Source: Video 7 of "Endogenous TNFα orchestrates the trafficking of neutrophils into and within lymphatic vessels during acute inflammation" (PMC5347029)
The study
The authors use intravital confocal microscopy of the cremaster muscle in living, anaesthetised mice to study how neutrophils enter and behave in lymphatic vessels during acute inflammation, and which molecules are involved.

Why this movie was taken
It is the anti-ICAM-1 condition of a comparison with isotype control and anti-MAC-1 antibodies. A LysM-GFP mouse was inflamed with complete Freund's adjuvant plus antigen; blocking antibody against the adhesion molecule ICAM-1 was injected locally 4.5 h later and imaging began about 90 min after that. Red is anti-LYVE-1 (lymphatic endothelium). Green objects are neutrophils, rendered as IMARIS surfaces and isolated from other cells. Lines are their tracks, coloured by time (bar at lower right, purple early to yellow late). PECAM-1 (blue) was also labelled but is not evident in the supplied frames. Single 3D view; one stack per minute for 90 min (methods) or 2 h (figure legend). No clock is printed and lymph flow direction is not marked. Scale bar 40 µm.

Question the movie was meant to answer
How do neutrophils inside a lymphatic vessel move when ICAM-1 is blocked, in speed, distance, straightness and direction?

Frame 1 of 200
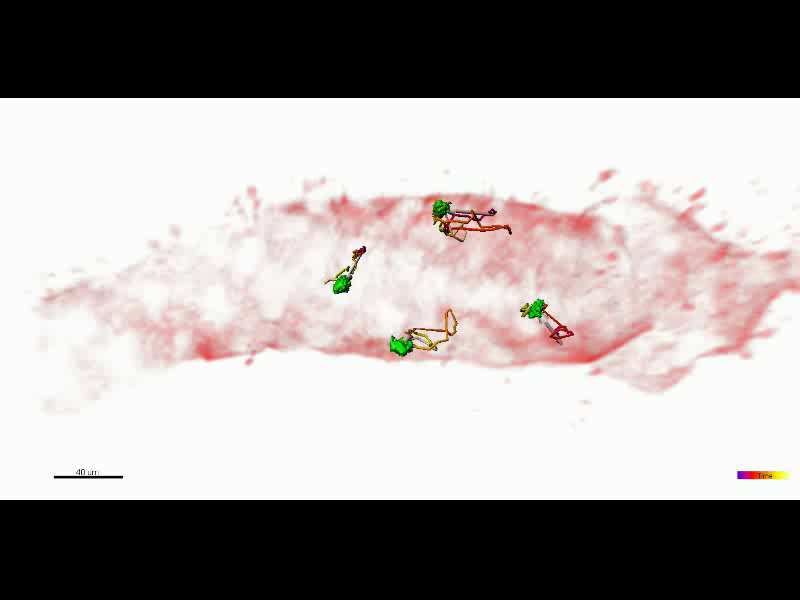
This is a lymphatic capillary in inflamed cremaster muscle, a drainage vessel that carries fluid and immune cells from the tissue toward lymph nodes. Its wall is a single layer of endothelial cells, shown by LYVE-1 as a tube roughly 90 µm wide with uneven, patchy labelling; LYVE-1-positive fragments outside may be macrophages or bits of neighbouring wall.

The adjuvant and antigen have recruited neutrophils, and four isolated ones, each about 10 µm across, lie within the vessel outline. In inflammation, lymphatic endothelium raises ICAM-1, which neutrophils can grip with β2 integrins such as MAC-1 (PMC8161367, PMC8393351). Cycles of gripping and release let actin-driven cells crawl along a surface. Blocking ICAM-1 asks whether the neutrophils need this foothold to travel quickly, straight and in a consistent direction inside the lymphatic.

The antibody has been acting for about 90 min when recording starts. The cells already sit at the late ends of their tracks, and straight lines join start to end, so this is probably the end of the recording and the tracks show completed paths. They bend, loop and double back within about 20 to 45 µm, suggesting motile cells making little net progress. Without the control and a marked lymph direction, this cannot yet be attributed to the block.

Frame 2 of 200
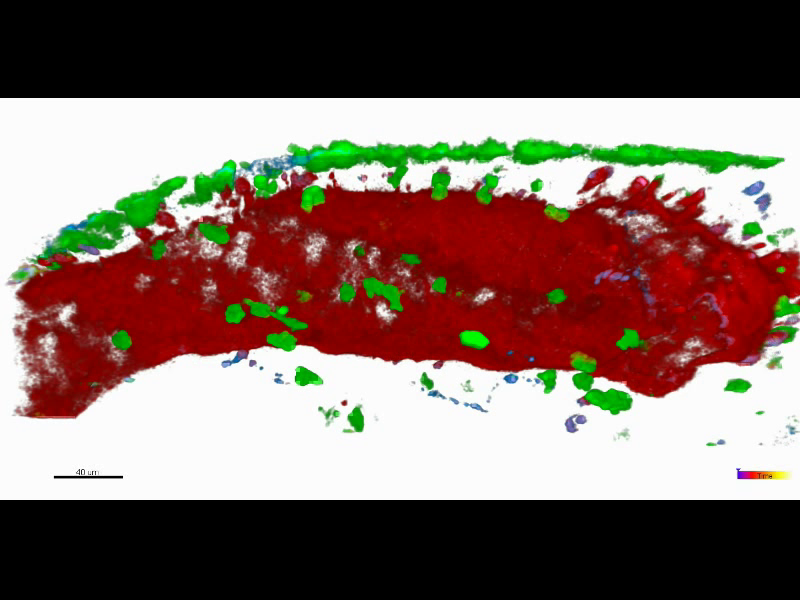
The inflamed tissue holds far more LysM-GFP cells than the four tracked neutrophils: they crowd around the lymphatic, and roughly a dozen or more overlie its LYVE-1 wall. The change from frame 1 is a switch to unsegmented data, not sudden recruitment or LYVE-1 upregulation. The time marker now sits at the start, so the opening frame was probably a tracked still from later.

Most GFP cells are compact, but several near the vessel's middle are elongated or touching, shapes consistent with crawling, though no movement can be read yet. LysM also marks monocytes and macrophages, so not all need be neutrophils. With the wall drawn nearly opaque, overlap alone cannot separate luminal cells from those outside.

A continuous GFP-bright band runs alongside the lymphatic, with fragments that are probably PECAM-1. It may be a leukocyte-lined blood vessel supplying these cells, or autofluorescent tissue. The effect of ICAM-1 blockade remains untested here.

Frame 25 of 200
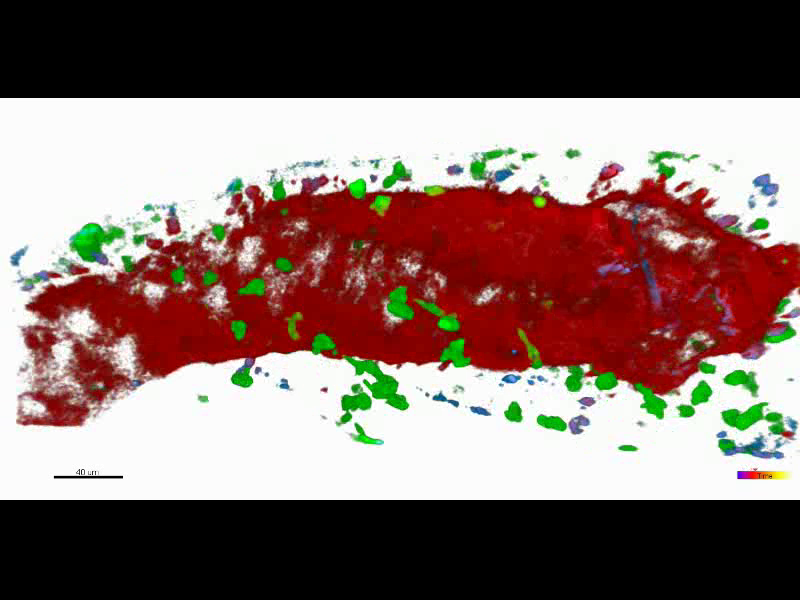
GFP-positive cells keep migrating in and around the lymphatic despite the ICAM-1 antibody. They change places and shape while the LYVE-1 wall holds its overall course, so they are moving relative to the tissue. One cell over the vessel's left part crosses about 30 µm toward the upper wall and then runs about 40 µm along the vessel, stepwise over several stacks. That pace and the irregular outlines suit actin-driven crawling better than carriage by lymph. A brighter cell at the lower edge instead lingers before disappearing from view. Motility evidently persists, perhaps through other adhesion ligands or low-adhesion squeezing, but any loss of speed or straightness needs the control.

GFP-positive area beneath the lymphatic roughly doubles. Part of this looks local: a chain of touching cells over the lower left margin spreads across the edge into the tissue below. The cells are drawn in front of the wall, so they are probably crawling over its outside rather than leaving the lumen. New recruitment may add to them. However, the neighbouring GFP band breaks up over the same stacks as the wall shifts about 3.5 µm and LYVE-1 gaps widen, so a change in imaged depth could contribute to both the gathering and the band's loss.

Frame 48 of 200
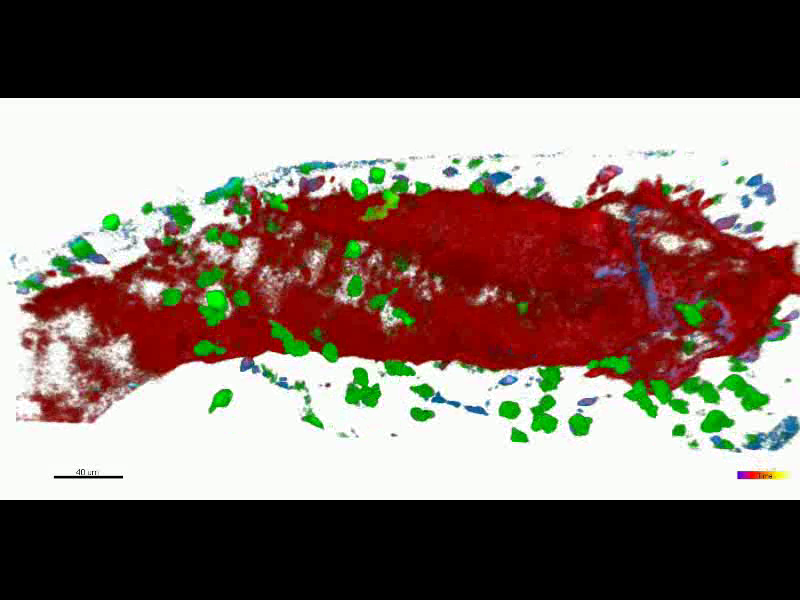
GFP-positive cells keep reshaping and redistributing despite the ICAM-1 antibody, and few hold one position for long. The group over the vessel's middle has largely dispersed or turned over, while more cells now overlie its left third. Motility therefore persists, probably through actin-driven crawling using other ligands or little adhesion, though crowding prevents tracing most individuals or judging their speed.

Near the right end, one to two cells stay close to a thin, curved, probably PECAM-1-positive structure, changing shape and spacing. It may be a small blood vessel crossing the lymphatic, with cells crawling beside it or leaving it; no crossing of its wall is resolved. A bright cell on the nearby lower lymphatic margin shifts little for much of the interval, then looks longer and dimmer. It may have paused before moving on, but entry into the lumen is not shown.

The crowd below the lymphatic stops growing early in this interval and then stays level, so arrivals and departures there now roughly balance. The wall also keeps its displaced position, so the crowd's persistence cannot rule out a depth shift. The GFP band above keeps thinning, and the upper-left crowding beside it rose and thinned again.

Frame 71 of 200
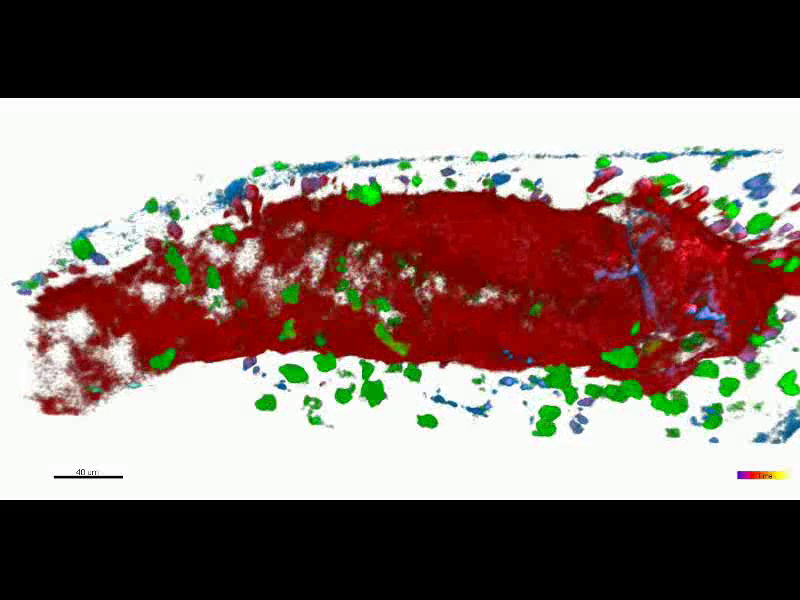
Neutrophils keep exchanging positions at the lymphatic margin despite the ICAM-1 antibody. Near the right end, a GFP-positive cell beside the crowd below the vessel stretches over the LYVE-1 edge, then rounds up on the wall and broadens again. A neighbour farther right extends a long process between the edge and the outside cells, then shortens. Stretching followed by rounding suits actin-driven protrusion and rear retraction, so blocked cells can still polarise and contract. These could be entry or exit attempts, or crawling over the outer wall; the projection does not show which, and touching cells may swap identities.

Over the left and middle vessel, cells keep rearranging and several end up elongated, without an obvious shared direction along the vessel.

The branched PECAM-1-positive structure at the right end fades briefly about a quarter of the way through this interval as wall gaps open, then returns in place, so the tissue moved momentarily and the structure is probably a small blood vessel. The crowd below persists through this movement, which favours real accumulation. A thin, continuous PECAM-1 line also reappears above the lymphatic, but without most of the GFP that once covered it. A blood vessel there may have lost its leukocytes; bleaching is less likely because GFP cells elsewhere stay bright.

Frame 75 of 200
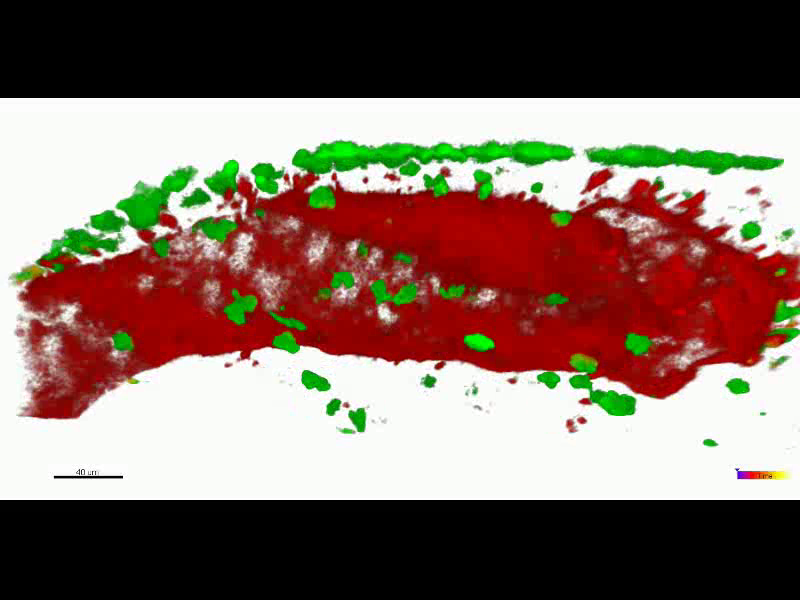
The recording has probably returned to its first time point, so the abrupt exchange of cells is not neutrophils leaving or arriving. The time marker is back at the start, the whole scene changes in one step to resemble the opening unsegmented view, and no cell then moves, so this interval offers no test of crawling under ICAM-1 block. PECAM-1 vanishes everywhere at once, because its channel has been switched off rather than because blood vessels have changed.

The return does let us compare start with end. GFP-positive area below the lymphatic is less than half its closing value at the start, which fits inflammatory cells accumulating outside the vessel despite the antibody, by recruitment or redistribution, though a change in imaged depth could contribute. The thick GFP band above shows the opposite: it is full at the start and had almost emptied by the end, even though a PECAM-1 line remained visible there. Leukocytes may have left that vessel and fed the tissue, but no cell was followed between the two.

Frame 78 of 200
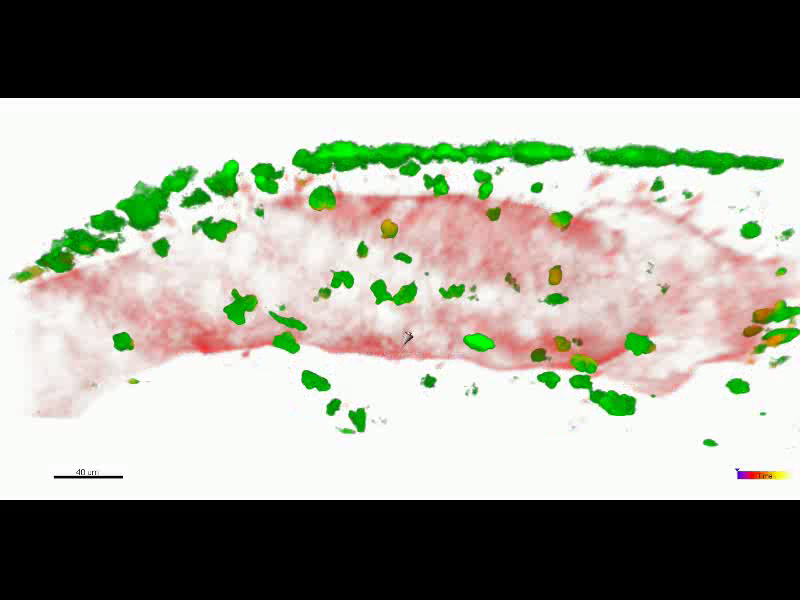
The lymphatic wall has been drawn more transparent, so more cells become visible at the same moment. The time marker stays at the start and every cell already visible keeps its place and shape, so LYVE-1 is not being lost or shed and no neutrophils are arriving.

Several GFP-positive cells hidden by the wall now appear: one in the upper middle of the vessel, others in its right half, and a few along the lower right margin. Many of them carry a LYVE-1 tint, which suggests they lie beneath or against the labelled near wall, making them candidates for luminal neutrophils. They could also sit within the wall or behind the far side. The untinted cells over the vessel are probably nearer the viewer or seen through LYVE-1 gaps.

This changes one earlier reading: cells that vanished or changed in number over the opaque wall may have slipped behind it rather than left. The effect of ICAM-1 blockade on crawling is not tested here.

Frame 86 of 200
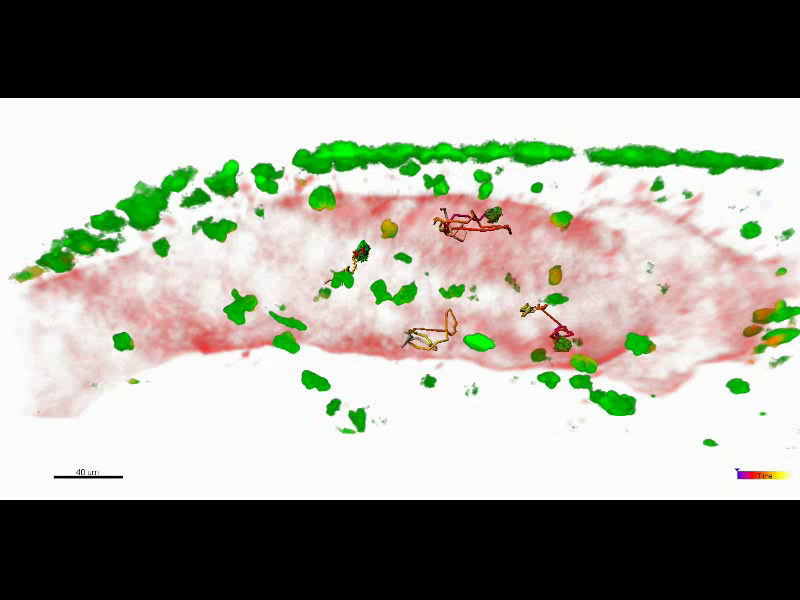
No cell moves in this interval, but the added tracks preview how four selected neutrophils will behave with ICAM-1 blocked. Three are marked at the start, including a LYVE-1-tinted one in the upper vessel and another near the lower right margin, so the authors probably judged these to lie in the lumen. The fourth track, low in mid-vessel, has no cell yet and begins in later colours, suggesting that its neutrophil enters the vessel, or merely the imaged depth, later.

The upper neutrophil's path runs back and forth along the vessel over about 40 µm, which argues against steady carriage by lymph. The lower right cell's path loops locally, makes one straighter run, then knots up again. The left cell's early path stays near its body before leading away. Repeated reversals and local dwelling fit motile cells with poor directional persistence, perhaps because their foothold is weakened, but four tracks without the control cannot show that.

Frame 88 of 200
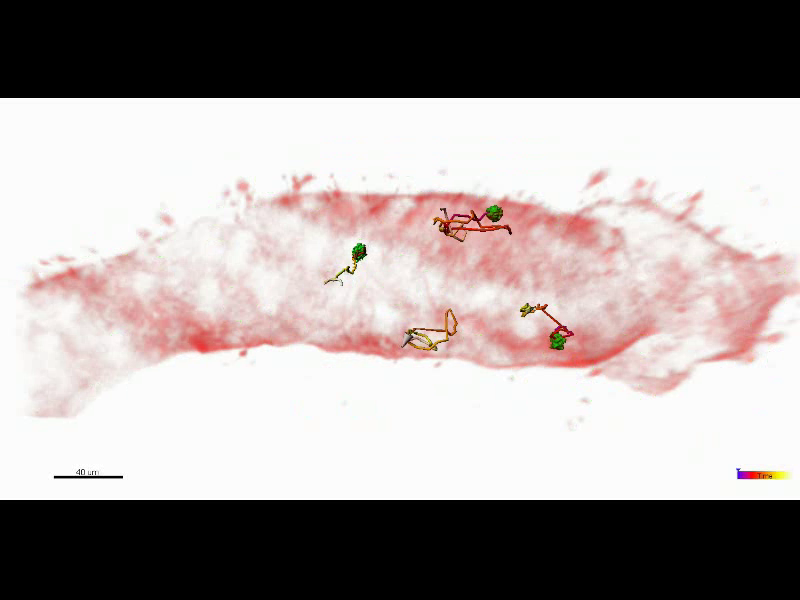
The neutrophils did not leave the lymphatic or its surroundings: the untracked GFP cells, and the GFP band above, all vanish at once because the display now keeps only the tracked cells. Three remain, and the fourth track still has no cell.

Playback has probably just begun, but little crawling can be read yet. The lower right neutrophil sits about 2 to 3 µm from its previous position with a changed outline, the left one shifts slightly less, and the upper one barely moves. The LYVE-1 wall itself moves a little over 1 µm at the same time, so tissue drift explains much of the left cell's shift and part of the lower right cell's, leaving at most a small step under ICAM-1 block.

The left neutrophil's full path is now uncovered. Its earlier colours cluster at the cell body and the roughly 25 µm departure is mostly late-coloured, so it will probably dwell for much of the recording before moving off. Such a delay could reflect weak traction without ICAM-1, or an ordinary pause.

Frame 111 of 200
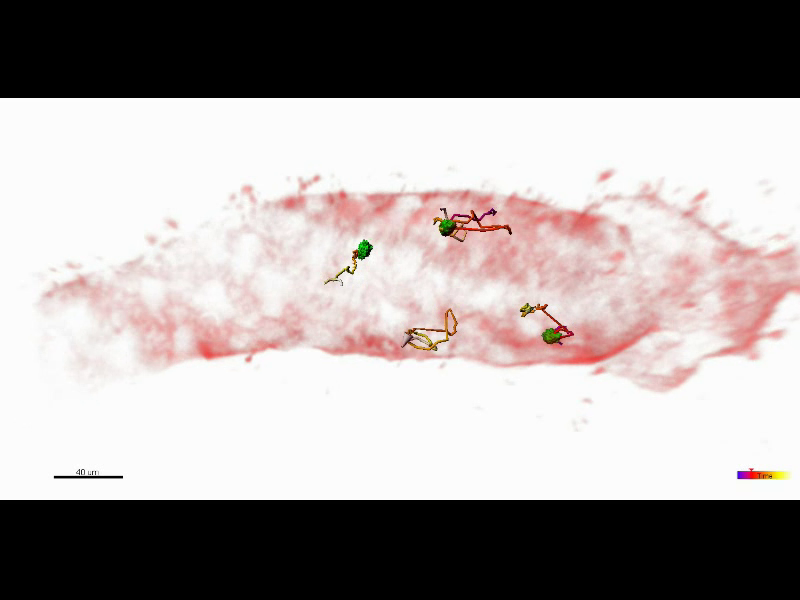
With ICAM-1 blocked, the three neutrophils crawl independently and share no direction, so lymph flow is unlikely to be carrying them. The upper cell first stays in place and stretches, then runs nearly 30 µm along the vessel toward the left and slows again. If playback covers the stated 90 min, the time marker's pace makes one video frame about one minute, and that run averages about 2.5 µm/min, with its fastest part near 4.5. Lymph in capillaries elsewhere flows at 3 to 5 µm per second (PMC8161367), far faster than this. The cell can therefore still generate traction, perhaps through other ligands, residual ICAM-1 or low-adhesion crawling.

The lower right neutrophil loops locally: it shifts toward the vessel interior, moves right while the upper cell runs left, then doubles back, ending only about 5 µm from its start. Repeatedly redirected protrusion could explain this, but so could local chemokine cues.

The left neutrophil changes outline but advances little. Its 3 to 4 µm shift matches rightward drift of the LYVE-1 wall. The fourth cell remains absent, and no control comparison is possible here.

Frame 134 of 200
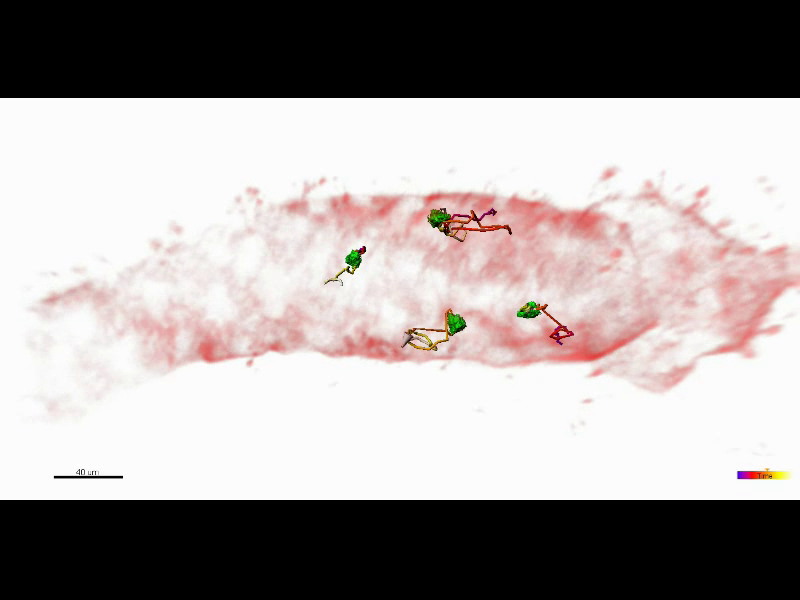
With ICAM-1 blocked, these neutrophils still alternate fast runs with pauses, and their weak point looks like holding a direction. The upper cell runs about 36 µm rightward along the vessel, then reverses by a slightly different route and finishes only 6 to 7 µm from where it began. At about one minute per video frame, it averages about 4.5 µm/min outward and 3 µm/min back, so traction persists. Reversal within an unchanged wall suggests repolarisation of the actin front, perhaps toward shifting chemokine cues, rather than lymph carriage.

The lower right neutrophil leaves its local loop in a roughly 16 µm dash toward the vessel interior, then slows to a creep. The fourth cell now appears already inside the lower wall outline, pauses, then runs about 20 µm rightward; whether it crossed the wall or entered the imaged depth is unresolved. Each of these two dashes is nearly complete by the next displayed image, about two minutes later, so the cells briefly reach roughly 8 to 10 µm/min and have clearly not lost motor power. The left cell shifts about 8 µm onto its departing path, partly perhaps by tissue drift. Without the isotype control, poor persistence cannot be assigned to the antibody.

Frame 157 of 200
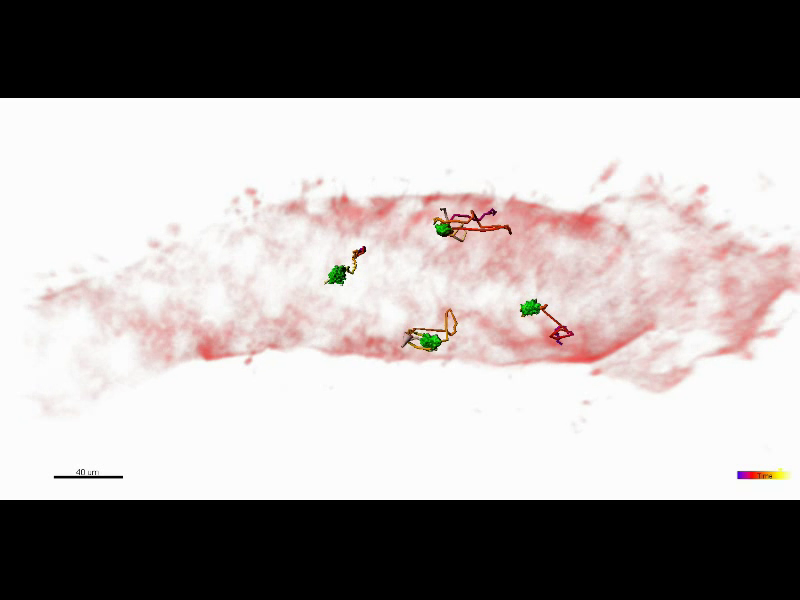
With ICAM-1 blocked, the neutrophils now split between active crawling and near-arrest within the same vessel. The late-appearing cell by the lower wall first pushes about 9 µm farther into the vessel interior, then doubles back: it dips toward the wall margin and runs left, covering about 40 µm at roughly 5 µm/min if one video frame is about a minute. It slows, turns and starts rightward again, roughly retracing the stretch where it appeared. Such fast running that earns little net distance again points to repeated repolarisation rather than lost motor power.

The upper and lower right cells stay within a few micrometres. The lower right one briefly extends and then rounds up, so it is probably still protruding without gaining traction or a committed front.

The left cell finally leaves its dwelling site, moving about 14 µm with its largest step at the end. The wall barely shifts, so this is crawling rather than tissue drift. Neighbours in one lumen behaving so differently suggests local cues or cell state, and the antibody's contribution remains untested without the control.

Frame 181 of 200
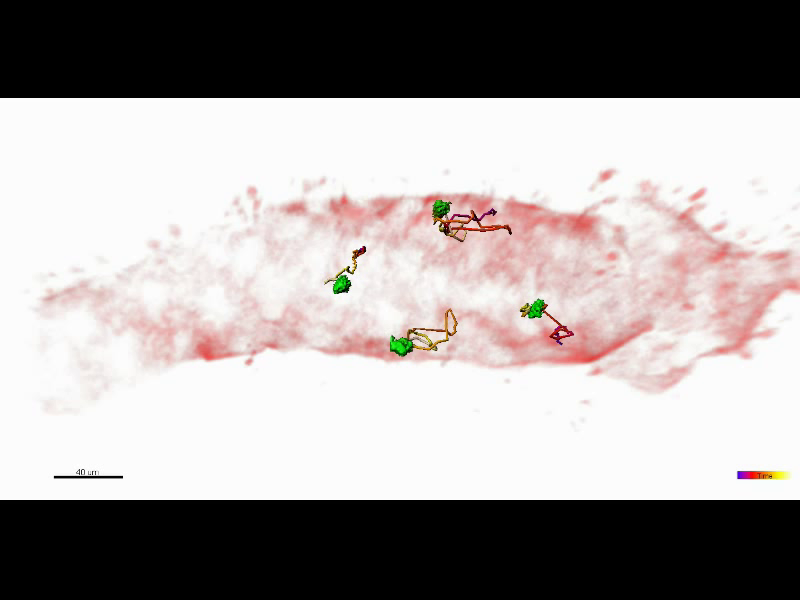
With ICAM-1 blocked, all four neutrophils still crawl, but each reverses again. The upper cell loops away from the wall, then makes a dash of about 22 µm to the upper margin, averaging about 4 µm/min. The lower cell edges rightward, pauses, then runs about 20 µm left. The left cell extends its departure by 7 to 8 µm before turning back by somewhat more than that, so its exit from the dwelling site was not a committed run. The lower right cell hovers, then steps back about 5 µm.

From about frame 176 all four stop together, so playback has probably ended rather than the cells arresting. The time marker has crossed its whole bar in about 88 frames, although the image changes only every second frame and some stacks seem to be skipped. The speeds therefore hold if the recording lasted 90 min; a two-hour recording would lower them by about a quarter.

The three cells tracked from the start finish only about 20 to 30 µm from their origins, and the fourth about 10 µm from where it appeared. Motor activity persists, probably using other ligands or low-adhesion crawling, while front polarity keeps resetting. Whether blockade causes this needs the control. No exit across the wall is shown.

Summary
In inflamed cremaster muscle, neutrophils gather around and apparently inside a LYVE-1-positive lymphatic. Inflamed lymphatic endothelium raises ICAM-1, which neutrophils can grip through β2 integrins such as MAC-1 (PMC8161367, PMC8393351); here that ligand was targeted with antibody.

The first pass (frames 2 to about 71) shows many LysM-GFP cells reshaping and moving, with more outside the lower wall by the end, while a GFP-bright band above empties. The isolated-cell pass (about frames 87 to 176) runs through the whole recording again, so one video frame is about one minute if it lasted 90 min. In the first 23 min the upper cell stretches and runs left, while the lower right cell loops. By about 46 min the upper cell has run right and returned, the lower right cell has dashed inward, and a fourth cell has appeared. By about 69 min the fourth cell has doubled back and the left cell has left its dwelling site. All four reverse again before playback stops. The cells keep their motility, probably through other ligands, residual ICAM-1 or low-adhesion crawling, but rarely hold a direction.

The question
Largely answered for these few cells. Under ICAM-1 blockade the tracked neutrophils move in bursts, typically 3 to 5 µm/min and briefly 8 to 10, separated by pauses, so they average about 1 to 2.7 µm/min (a quarter less if the recording lasted two hours). The upper cell travels about 200 µm but ends 30 µm from its start; the left and lower right cells end about 22 µm away and the fourth about 10 µm. Net distance is only 8 to 27% of path length. Moment to moment no direction is shared, although all four end somewhat left of their starts.

In the paper's isotype-control movie (Supplementary Video 6), four neutrophils measured in the same way average about 3.6 to 5 µm/min, with net distance about 40 to 75% of path, and finish roughly 90 to 280 µm away along the vessel, three one way and one the other. With anti-MAC-1 (Supplementary Video 8) the four tracked cells end no more than about 25 µm from their starts. So ICAM-1 blockade goes with slower, much less straight and shorter travel, and the similar anti-MAC-1 outcome fits a MAC-1 to ICAM-1 foothold. These are single recordings of selected cells in different vessels, so the comparison supports an effect without proving it. Flow direction is unmarked, so upstream or downstream is unknown.

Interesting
First, the fourth neutrophil roughly retraces its own route near the lower wall (frames 134 to 181). It might follow a local chemokine deposit or a groove between endothelial cells. Moderately sure of the retracing, unsure of the cause. Test by imaging junctions and chemokines such as CCL21, which guides dendritic cells inside lymphatic capillaries (PMC8161367), alongside many tracks.

Second, the left neutrophil stays nearly in place for about 45 min, then leaves, while others run. It may have been held by a local contact or changed activation state. Fairly sure of the delay; the small early shifts partly reflect tissue drift. Test by comparing dwell times across treatments and imaging integrin activation or contacts with other leukocytes.

Third, GFP-positive area below the lymphatic more than doubles, mostly between frames 11 and 31, while the band above loses about nine tenths of its GFP (frame 3 against frame 71) yet keeps a PECAM-1 line. A blood vessel may have emptied its leukocytes into the tissue, and a chain of cells spreading off the lymphatic's lower margin adds to the crowd. Fairly sure of both changes, unsure of the link, since the tissue also shifted. Test with drift-corrected volumes, counts inside and outside each wall, photoconverted cells and isotype controls.

